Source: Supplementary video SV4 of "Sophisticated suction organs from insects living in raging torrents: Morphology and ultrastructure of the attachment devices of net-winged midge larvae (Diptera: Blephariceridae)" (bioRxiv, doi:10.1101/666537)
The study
The authors describe the form and live movements of the suction organs of Liponeura larvae, which live on rocks in fast alpine streams. Each larva has six ventral suckers. In each, a disc touches the surface, and a central opening leads to a chamber with a muscle-driven piston. They use electron and confocal microscopy, X-ray tomography and live contact imaging.

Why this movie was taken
It is part of the live description of the disc's contact zone. A live, wild-collected, untreated L. cinerascens larva sits on a glass coverslip in a little water, seen through the glass by interference reflection microscopy (green light, 546 nm; no stain). Grey levels report distance from the glass: black is close contact, white slightly further away, grey further still. Single panel; the large round area is the central opening, and the disc has a V-shaped cut (V-notch) at its anterior edge. Scale bar 50 µm; frame interval not given.

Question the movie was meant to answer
Does the disc's contact with the glass change while the attached larva works its piston, and if so, where and how?

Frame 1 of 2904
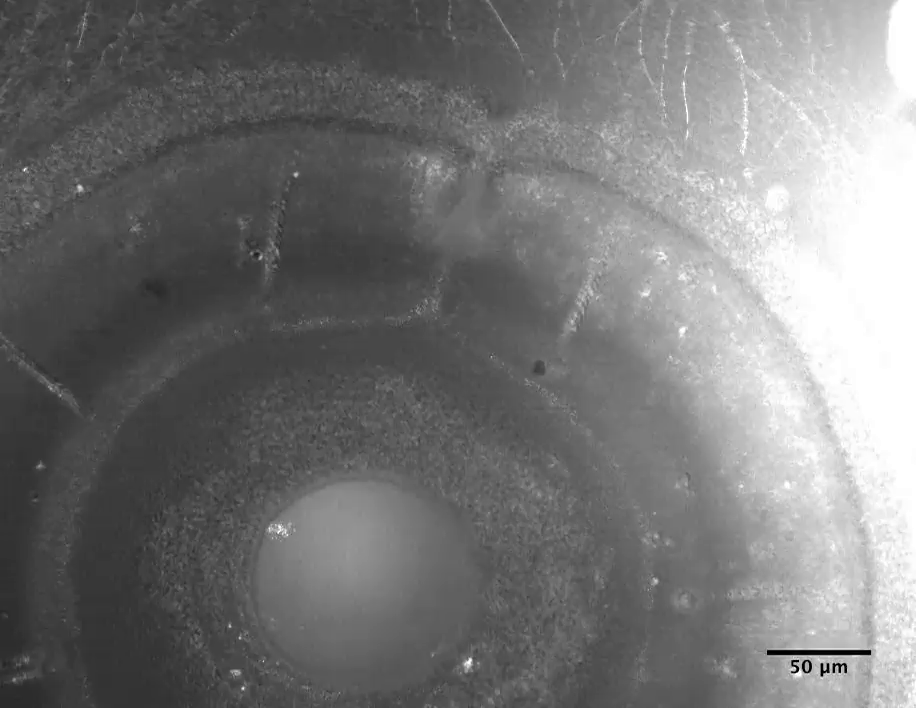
The larva is holding the glass with one of its six ventral suckers, a cuticular disc that works as a muscle-driven suction cup. Muscles raise a piston in the chamber above the central opening. If the rim seals, this enlarges the chamber and drops its pressure below ambient, so outside pressure pushes the disc onto the substrate. Fine cuticular spines (microtrichia) beneath the disc are thought to add grip against shear, and the anterior V-notch is probably a valve that breaks the seal for release. The movie tests whether piston work changes how closely this underside touches the glass.

At the start the disc is spread flat, with its outer rim a continuous thin dark line that is interrupted at the apparently closed V-notch, as expected of a seal close to the glass. Around the opening, the cuticle carries a finely speckled zone, probably microtrichial tips. It is mostly mid-grey with small darker points, so close contact seems sparse there, and a smoother, darker band surrounds it. The piston itself is not resolved, so its position and the chamber pressure are unknown. The brightening toward one side is partly uneven illumination or glare, so changes at one place will be more reliable than comparisons across the disc.

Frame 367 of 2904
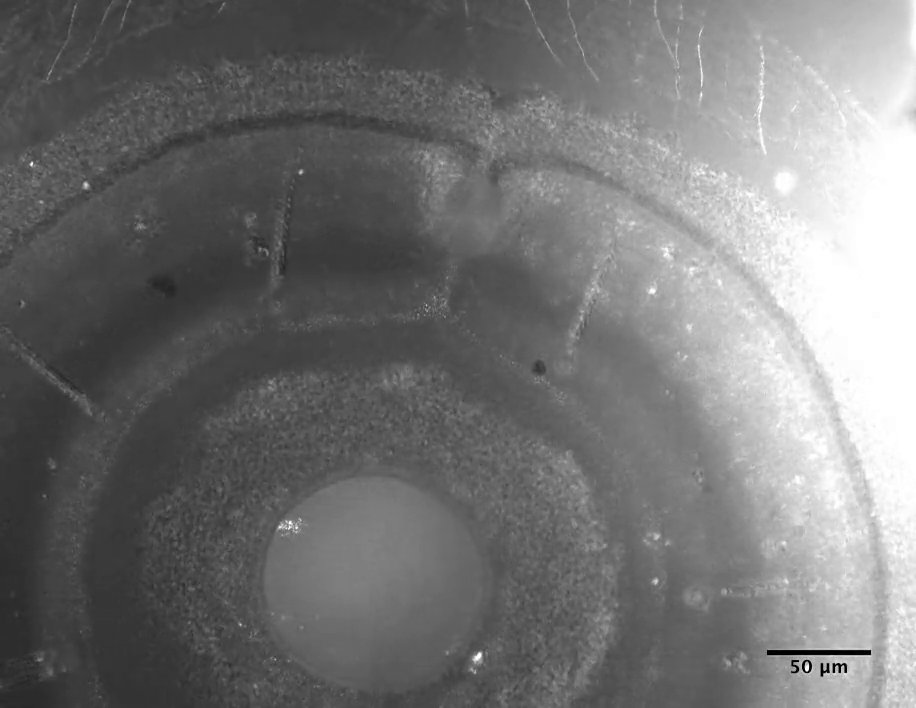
The sucker first loosens its inner contact, then rebuilds it, in step with something inside the central opening, most likely the piston. The speckled, probably microtrichial, zone changes little at first. It then fades and draws in by about 10 µm on the side left of the notch in this view, just as the opening becomes bright-centred. Its dark points return while the opening is still bright. Once the opening turns evenly grey, the zone spreads outward and gains a crisp, patchily bright border. A piston lowered and then raised away from the glass, dropping chamber pressure and pressing the disc down, would explain both; in a related larva, raising the piston brought more of the disc into close contact (PMC8565926). Pressure is not measured here.

The body moves too. The hairs outside the disc travel well over 10 µm forward past the anchored sucker as contact returns, so the larva is probably leaning ahead over a sucker that holds. The disc itself shifts only about 3 µm, mostly sideways, during the loosening, while a dark speck, perhaps on the glass, stays put. The rim's dark line pales and recovers with the zone but stays continuous, and the V-notch stays closed.

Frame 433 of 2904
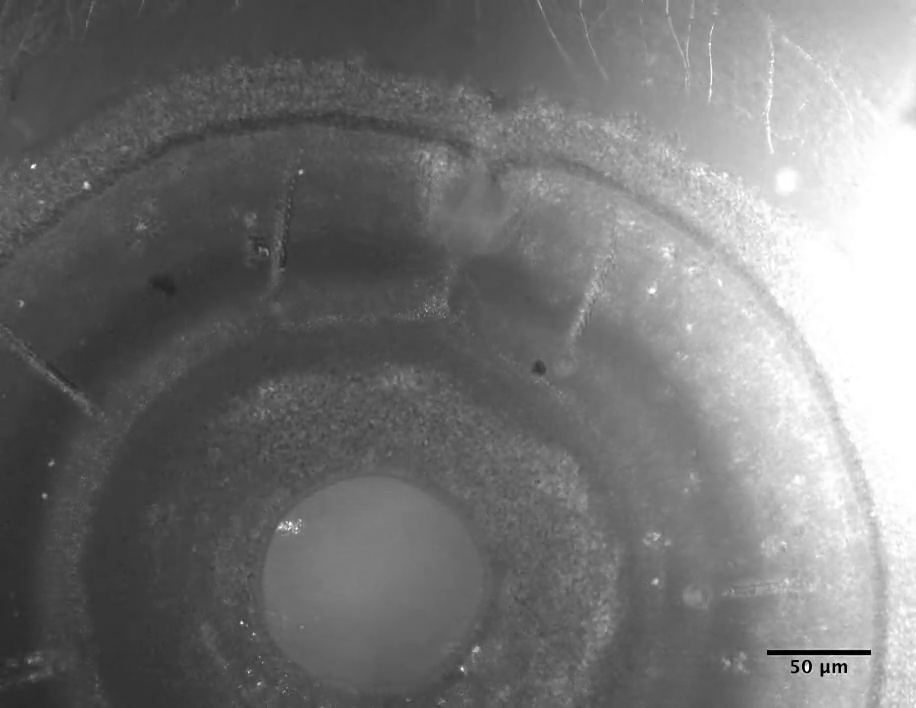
The sucker widens its inner contact a little further, then begins to let go, and the first sign is at the V-notch. For most of the interval the speckled zone creeps outward by about 3–5 µm while the opening stays evenly grey, as expected of a piston still held raised. Then the cuticle between the two dark lips of the notch turns pale within a few frames, so the lips have probably lifted or parted slightly. Shortly afterwards the speckled zone fades on the side of the opening that lies to the left of the notch in this view, while it stays strong toward the notch and on the opposite side.

The opening has not yet brightened, so this loosening starts before any visible piston descent. The V-notch is a muscle-opened release that in a related larva often opens before a step forward (PMC8565926), and a slight lifting of its lips would fit that. The hairs outside the disc stop advancing and begin to slip back by about 2 µm, so the body's pull may also have changed. The rim remains traceable and no wide channel opens at the notch, so this is a partial, local loosening and not detachment.

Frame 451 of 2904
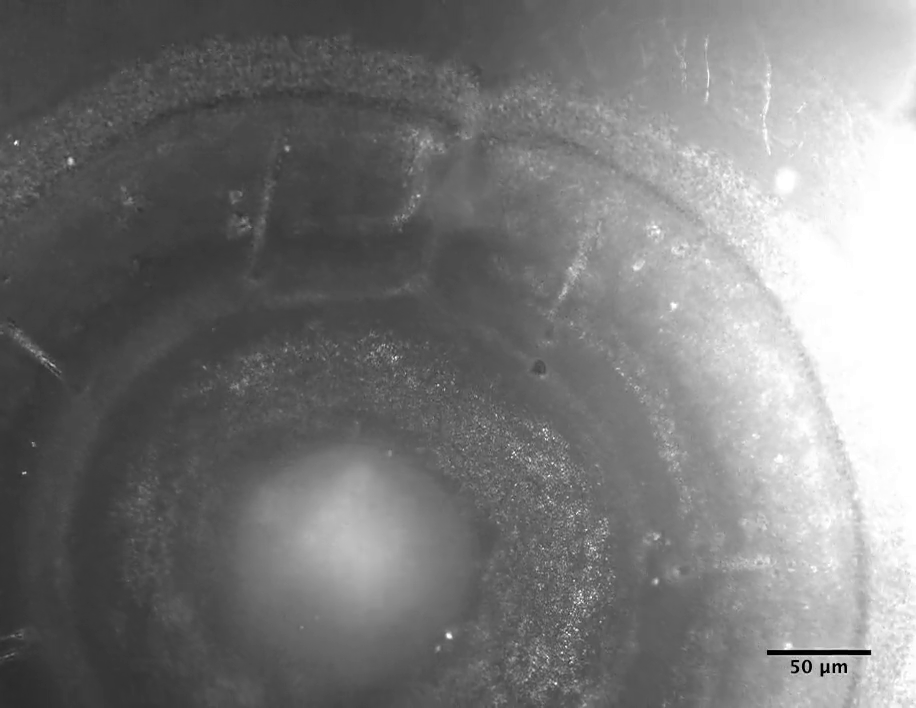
The sucker loosens across the disc within a few frames and slides about 13 µm, mostly toward its notched anterior edge, past the dark speck that stays put on the glass. The opening's margin blurs and its centre brightens, while the cuticle around it loses its dark contact points. Farther out, bright speckle strengthens along the speckled zone's border, reappears on the side that had just faded, and emerges in another arc outside the inner ridge. The speck stays fairly sharp, so the disc's centre has probably lifted while spine tips farther out sit close to, but not all against, the glass.

The slide follows the body's earlier advance over the anchored sucker, so the disc is probably catching up once its grip weakens. A lowered piston or an upward body pull could loosen the centre; neither its direction nor the pressure is visible.

A bright opening can accompany strong bright speckle at the zone's edge, but that speckle is sparse and lacks the dense dark points of full contact. The seal region takes part: the rim's dark line loses roughly a third of its contrast and the pale streak between the notch lips persists. The rim remains traceable, so the disc shifts without detaching.

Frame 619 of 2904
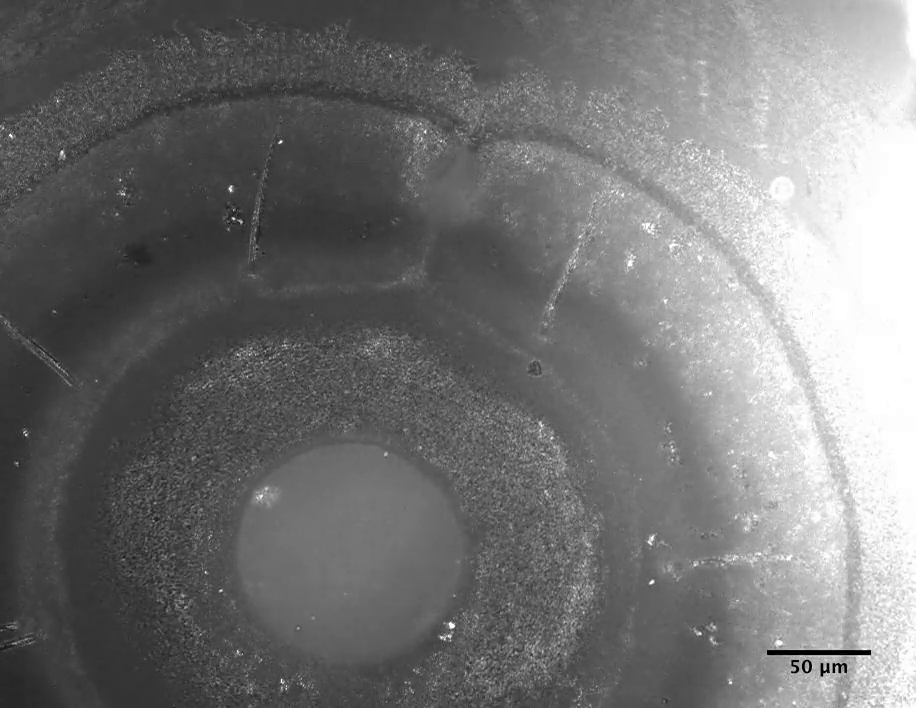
The sucker finishes its slide and then re-establishes its inner contact in two steps. The disc moves a last 3 µm or so forward past the speck on the glass and then holds its place. The centre recovers first: after peaking briefly, the bright centre of the opening fades and its edge sharpens, as the bright outer speckle and the extra arc beyond the inner ridge fade. The speckled zone then fills in more slowly around the opening and spreads outward, reaching the previously loosened left side last. It ends as a broad ring of mixed dark and white points, so many spine tips and the cuticle around them have probably been drawn back toward the glass.

A piston raised again, lowering chamber pressure and pressing the disc down, would fit this order. The body also settles: the outside hairs slip back by about 6 µm while the zone is spreading, so a body that stops pulling could contribute. The crisp texture at the end partly reflects a focus change, but the zone was already spreading before it. The rim's line darkens again and the notch lips close up, suggesting that the seal region tightened along with the centre.

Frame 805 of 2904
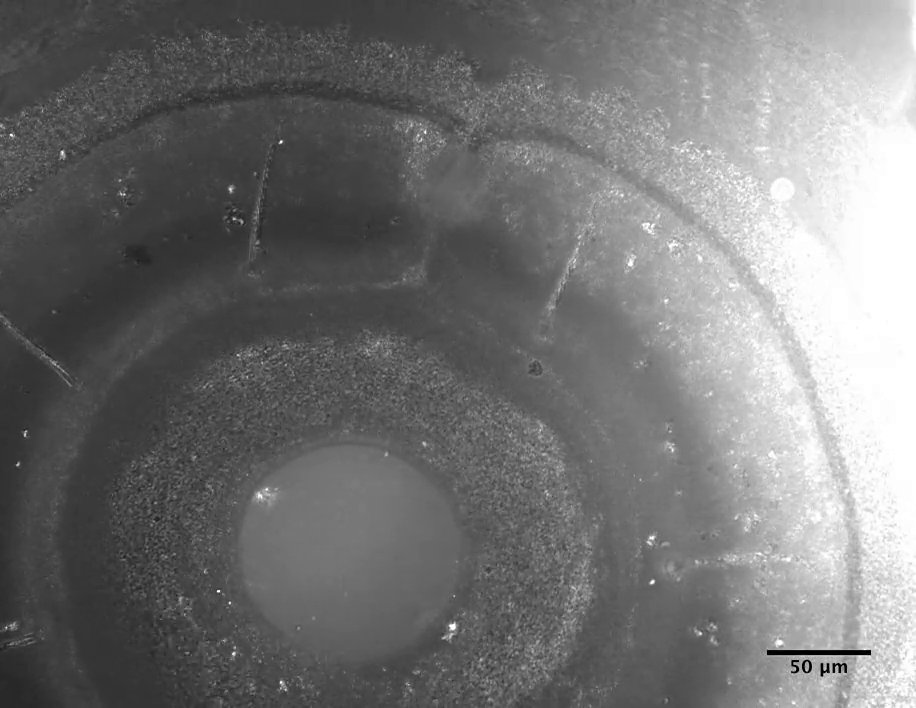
The sucker holds its restored grip through this interval, with no clear new loosening or sliding. The broad ring of mixed dark and white points keeps almost the same outer border, and the opening stays evenly grey, without the bright centre seen when the middle of the disc seemed to lift. The disc also keeps its position relative to the speck on the glass. The piston is probably being held rather than cycled, with muscle tension and a sealed rim maintaining the disc's contact, although neither pressure nor muscle activity is visible.

The ring's mid-interval softening and return is mainly refocusing: the speck and disc ridges blur too, while hairs outside the disc sharpen and later fade. Those hairs stay nearly in place, so the body is holding still as well; their visibility follows focus, and only a change of their position would report body movement. Speckle is slightly sparser beside the opening at the end, too small a change to call a release.

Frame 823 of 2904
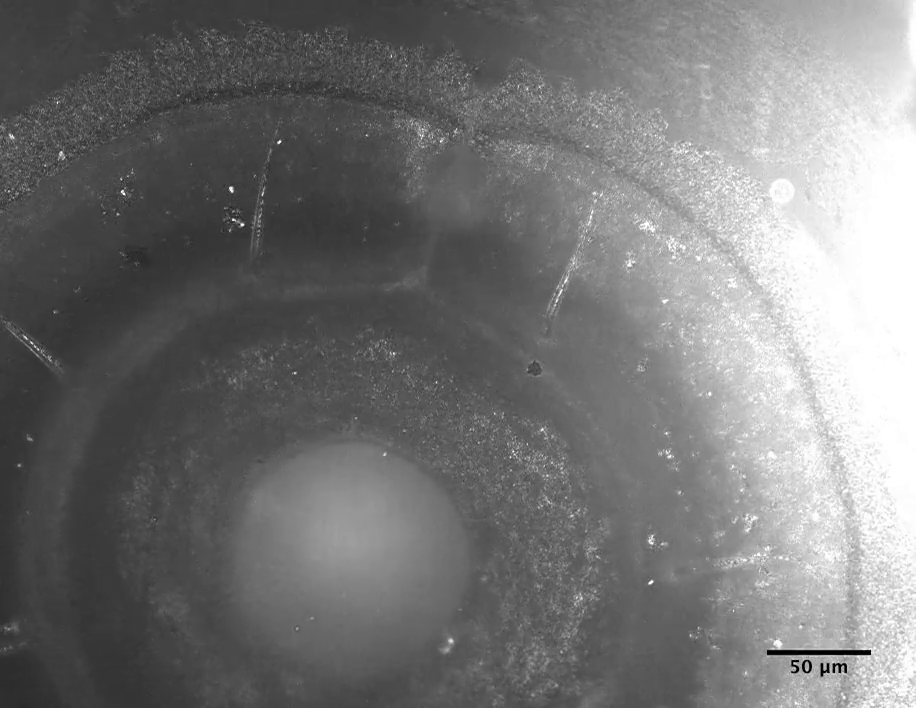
The sucker loosens its central grip again, this time almost in place: the disc moves at most a few micrometres relative to the speck on the glass. The speckled zone loses most of its dark contact points first, earliest on the side left of the notch in this view, the same side that loosened before. The opening then brightens from its centre and its margin softens. This roughly reverses the order of recovery, when the centre settled before the ring filled in.

The speck and tiny dots within the opening stay sharp while the opening's edge and the clumps beside it blur, so the cuticle there has probably lifted away from the glass. Sparse bright speckle persists along the outer border and most densely on the opposite side, where spine tips probably remain near it. A lowered piston relaxing suction, or the body pulling the disc's centre upward, could both do this; the outside hairs barely move, so a large body movement is not evident. The rim takes part too: its dark line pales by about a fifth and the notch lips lighten, but it remains continuous and no clear gap opens. The sucker can therefore weaken contact from the centre to the rim without sliding or breaking free.

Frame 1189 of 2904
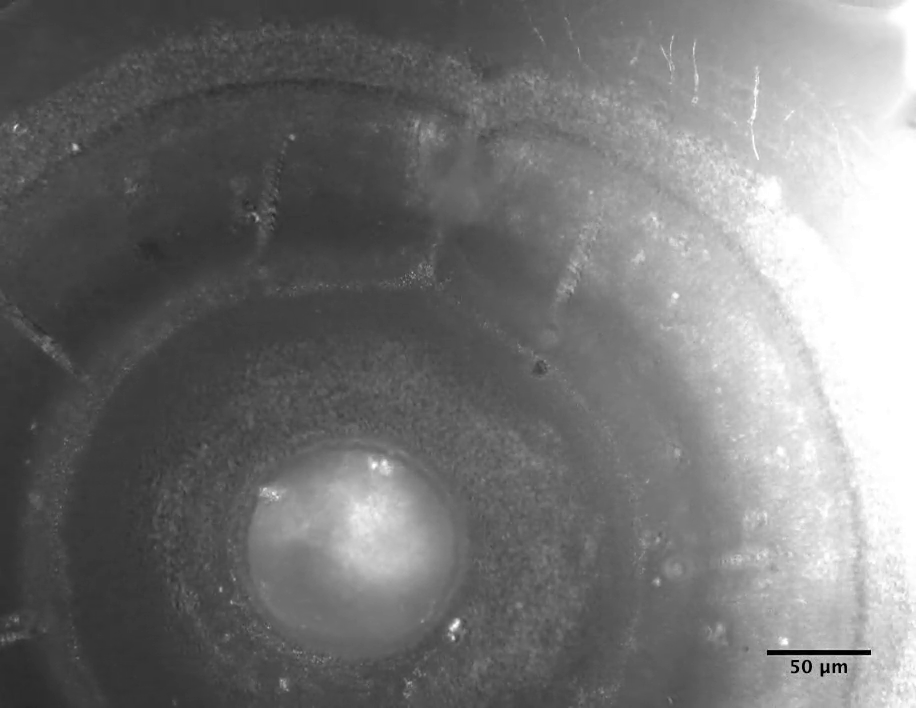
The sucker regains part of its inner contact while something inside the opening comes into view, possibly the piston's end. The opening first gains an off-centre bright patch. Mixed dark and white points then refill the speckled zone up to the opening, beginning on the notch-facing side and reaching the loosened left side last, within about the first quarter of the interval. The cuticle beside the opening has probably settled back toward the glass. The recovery is incomplete: when focus returns to the contact plane, the zone's outer border still lies about 5–10 µm inside its position before the loosening, and the rim's line stays pale. A piston that stays low would fit, with spines near the opening touching but suction too weak to draw down the wider ring.

The patch, the clumps beside it and the opening edge sharpen at the farther focus, so they lie above the contact plane. Chamber lining or trapped debris could also reflect there.

The body first slips back by about 5 µm, then later steps forward by a similar amount. The disc follows within the same few frames, sliding about 3 µm forward and sideways past the speck while focus is steady. The V-notch shows no wide opening.

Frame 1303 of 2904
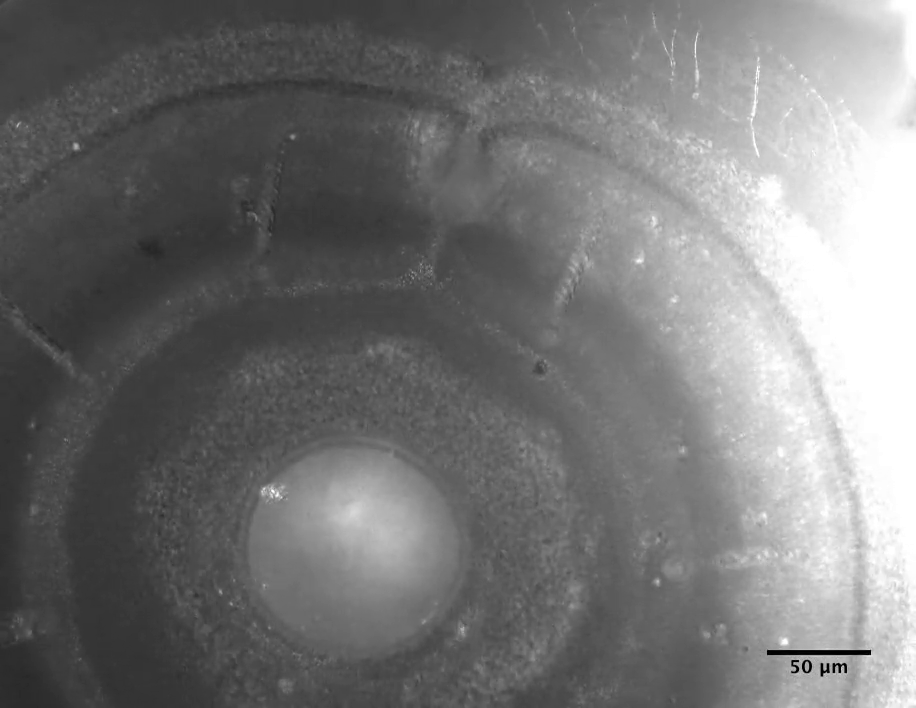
The sucker strengthens its inner contact just as the structure inside the opening withdraws from view, which fits a piston being raised. That structure first makes a brief partial excursion: its textured bright patch smooths and the clump nearest the notch slides almost behind the opening's margin, then both return, with no clear change in the speckled zone. Late in the interval the clump disappears again, and this time the patch fades to a diffuse glow. By the end the speckled zone has denser dark and white points and a firmer outer border, lying a few micrometres farther out in places, so more spine tips have probably been drawn toward the glass.

Refocusing may add to this, since clumps beside the opening blur, but the speck and the clump at the left margin stay sharp. A small piston movement may therefore leave contact unchanged while a larger one presses the disc down, though pressure remains unseen. The rim and V-notch show no opening, and the disc does not slide.

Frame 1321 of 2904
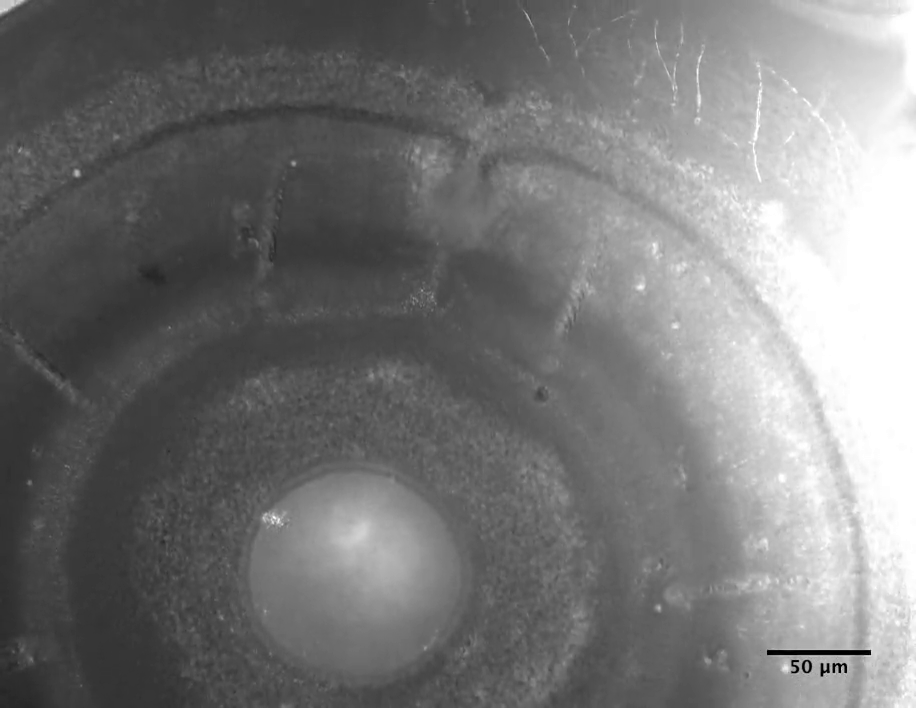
The sucker keeps strengthening the inner contact it had just gained and does not slide. The disc, opening, V-notch, outside hairs and the speck all drift together by about 12 µm away from the notched edge, so the coverslip or stage was probably being moved. A larva dragging the speck along is less likely, because the disc slid past that speck earlier.

The speckled zone keeps its dense dark and white points, and its outer border moves a further 2–3 µm outward with a firmer edge, so more spine tips are probably still settling close to the glass. Bright clumps beside the opening fade a little further, but the speck softens too, so a slight focus change could explain this. The diffuse glow inside the opening persists without the textured patch returning, and the clump at its left margin stays put. A piston held raised, rather than cycled, would fit, though pressure remains unseen. The rim's line looks darker, although the drift moves it under different illumination, and the V-notch shows no opening.

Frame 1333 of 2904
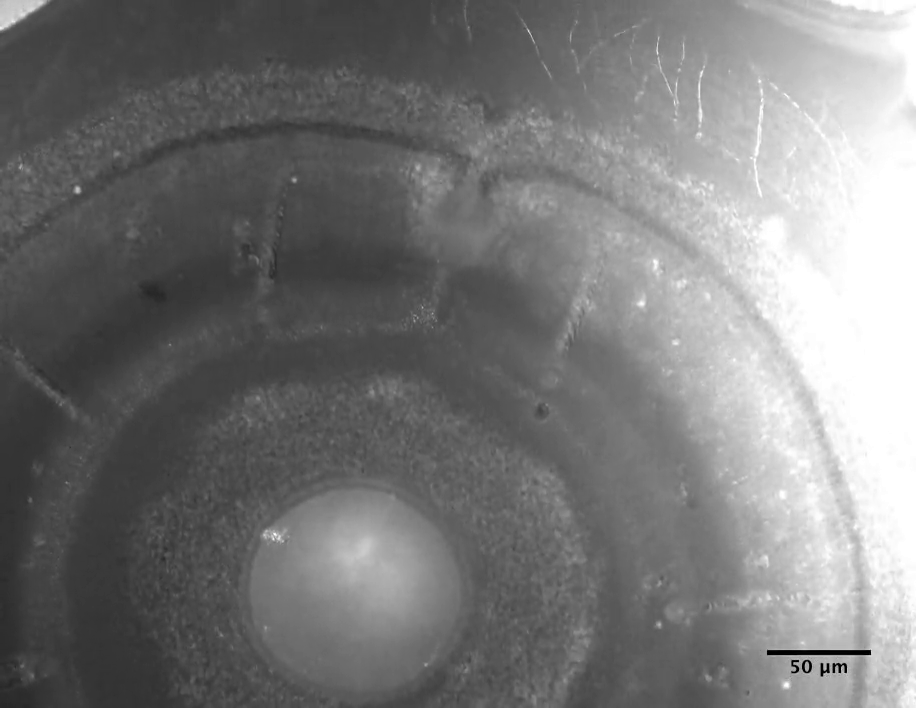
The sucker holds its strong inner contact, and the piston shows no new stroke. The disc, opening, V-notch, outside hairs and the speck all keep drifting together, by a further 8 µm or so away from the notched edge, so the stage or coverslip is probably still being moved. The larva itself shows no clear slide, because the disc keeps its place beside the speck.

The speckled zone keeps its dense dark and white points right up to the opening. Its outer border may creep outward by a few micrometres on both sides of the opening, which would fit spine tips still settling toward the glass, but this is close to what can be told apart from slight refocusing. The glow inside the opening and the clump at its left margin move only with the disc, as expected if the piston is held steady, although neither its position nor the pressure is visible. The rim and V-notch show no opening.

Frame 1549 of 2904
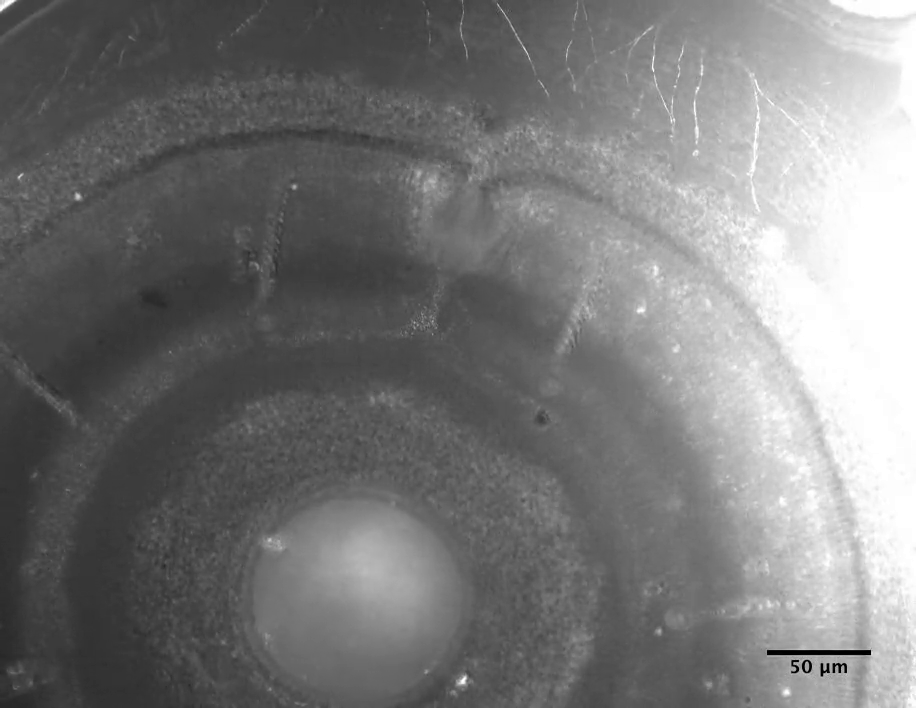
The sucker first gains a little more inner contact, holds it, then begins to loosen late in the interval. The speckled zone's outer border creeps outward by roughly 4–8 µm and its dark points become denser, which supports the slow settling of spine tips suspected in the last note.

The change then starts as the body moves: the outside hairs slip back by about 5 µm relative to the speck, and at the same time the opening's margin softens and shifts a couple of micrometres away from the notch, past the clump on its left side. The opening's glow first dims and loses its finer structure while the zone's border already begins to retreat, and only at the end does it brighten again. The speck stays fairly sharp, so cuticle near the opening has probably begun lifting off the glass, although slight refocusing may contribute.

Because contact starts to fall while the opening is still dim, a body pull or tilt explains the onset better than a lowered piston, which may join in later. The shared drift stops early, and the disc keeps its place beside the speck. The rim's line pales slightly near the end, but the V-notch shows no opening, so the loosening appears confined within the seal.

